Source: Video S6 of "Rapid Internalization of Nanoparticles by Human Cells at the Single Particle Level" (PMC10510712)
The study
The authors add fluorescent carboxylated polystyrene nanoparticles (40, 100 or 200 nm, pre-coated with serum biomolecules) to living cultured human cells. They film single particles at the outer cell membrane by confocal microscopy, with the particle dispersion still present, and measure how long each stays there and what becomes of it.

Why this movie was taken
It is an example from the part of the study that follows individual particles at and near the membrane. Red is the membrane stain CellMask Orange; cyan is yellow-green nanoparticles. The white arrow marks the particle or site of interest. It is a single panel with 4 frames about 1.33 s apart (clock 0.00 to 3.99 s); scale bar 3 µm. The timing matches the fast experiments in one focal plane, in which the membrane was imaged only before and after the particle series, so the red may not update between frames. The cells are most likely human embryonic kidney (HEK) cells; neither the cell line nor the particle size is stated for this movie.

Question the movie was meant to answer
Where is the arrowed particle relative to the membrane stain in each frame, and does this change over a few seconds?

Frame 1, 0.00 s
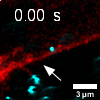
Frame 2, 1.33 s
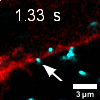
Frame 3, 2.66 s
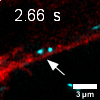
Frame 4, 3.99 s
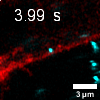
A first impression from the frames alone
The supposedly internalised particle leaves too quickly for ordinary cytoplasmic confinement. Frames show: the particle counted as cell-side at 2.66 s is gone from its site by 3.99 s, while the neighbour at a similar distance from the stain stays. Established knowledge: crowded cytoplasm strongly slows particles tens to hundreds of nm across, and freshly formed vesicles near cortical actin usually move little in a second. Inference: leaving the focal plane in 1.33 s fits a particle in medium over or under a sloping edge better than passive motion in cytoplasm. Motor-driven transport of a vesicle along z, or a large lateral jump, remains possible. The exit is therefore evidence about the side of the membrane, and it weakens the entry reading.

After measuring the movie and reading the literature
A vanishing particle leaves entry unproven
One nanoparticle counted as having entered a cell is gone 1.3 seconds later while its neighbour stays; a single image plane cannot tell entry from passing over or under the cell edge, and the authors already report the disappearance and argue that entry was real.

First, what cannot be settled. The claim needs particles known to be internal, a z-stack and an updated membrane image. None exists for this event, and the one control that could be run speaks partly against the claim.

What is seen: in one movie, one 100 nm particle is 0.32 µm outside the stain ridge at 1.33 s, about 0.6 µm inside at 2.66 s, and at background by 3.99 s. Its neighbour, 1.24 µm away, is present in 4 of 4 frames with steady brightness. The neighbour is only 0.25-0.35 µm from the ridge, so the first reader's 'similar distance' is wrong and it may simply be stuck to the membrane.

What is inferred: a vesicle drifting at 0.01 µm2/s would almost never leave the section in 1.33 s, whereas a particle at 1 µm2/s usually would. That supports the reader's logic if internal particles are slow. Video S4 says they need not be. Its arrowed particle, which the authors regard as internal, moves 0.26-0.83 µm per frame, corresponding to roughly a one-in-four chance of exit per frame. It stayed visible through frame 10 and then vanished too. A fast exit is therefore weak evidence about side.

Two results lean toward an outside particle. Dim, streaked objects lie over the cell side in frames 2, 3 and 4, one per frame and at changing places, which suggests mobile particles above or below the edge. In frame 3 the target's row-to-row jitter (0.58 px) exceeds all 25 held spots in S4 and all 4 of the neighbour. But the margin is 0.03 px, the cut was chosen afterwards, the frame-2 value falls in the held range, and the target is brighter and sharper than the dim objects. Mistaken linking of two particles is also possible, since medium particles are nearly all replaced each frame.

The paper prints this event as Figure 5a,b and Video S6, says many particles vanish after internalization, raises non-entry, and rejects it because of the 720 nm separation. That distance argues against an aborted pit; it does not by itself exclude a particle above or below a sloping edge. Its cold control (S8) and 28 of 30 membrane-enclosed particles (S12) support entry in general, not this event.

Verdict: the disappearance is real and already published. Entry is unproven here rather than refuted; I put outside-and-mobile at about 45%, entry then transport at 30%, mistaken linking at 20%. What remains new is a modest criticism of one example.

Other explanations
(a) True entry, then active transport or axial motion (about 30%). For: 720 nm profile; S4 steps to 0.83 µm per frame; about 1 µm/s bursts in Fig 5c and several µm/s cited. Against: no later frame shows it; the authors did not often see particles just inside the membrane moving rapidly in x-y. (b) Frame-2 and frame-3 spots are different particles (about 20%). For: 2-5 medium particles per about 61 µm2 per frame, nearly all replaced each frame. Against: it is the only bright compact newcomer on the cell side in 4 frames. It leaves the frame-3 side open. (c) Entry then exocytosis within 1.33 s (about 3%): named in the paper, no evidence here. (d) Bleaching, blinking, focus change or merging with the neighbour (about 2%): neighbour unchanged.

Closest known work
PMC10510712 (source, opened): same event, same disappearance, non-entry alternative stated and rejected. What is left: the neighbour is not depth-matched, the dim cell-side objects, and the S4 comparison; a criticism, not a new phenomenon. PMC3637372 (opened, passages): carboxylated polystyrene in HEp-2 cells, uptake within seconds, D about 0.8 µm2/s in the nucleus by FCS; shows particles inside cells need not be slow, which weakens the exit-speed argument; it does not test membrane side for single particles. PMC5249096 (opened, passages): motion classification of nanoparticles near and in cells; method only. PMC4222454 and PMC9841004 (abstracts in search only): 3D uptake counting and 3D tracking.

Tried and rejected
Merging with the neighbour, membrane or stage shift in the red, and focus loss. Faint frame-4 cloud as the lost particle: too diffuse to assign. In-scan jitter as a decisive mobility test: it separates groups on average (S4 held medians 0.29-0.34 px, medium 0.51) but overlaps widely, and the target's two frames disagree. My earlier statement that passive motion is excluded for an internal particle: withdrawn for exit, because S4 steps imply faster motion than 0.01 µm2/s. Exit rate from other movies: one usable movie, sides unproven. Searches returned no paper using exit speed to decide membrane side.

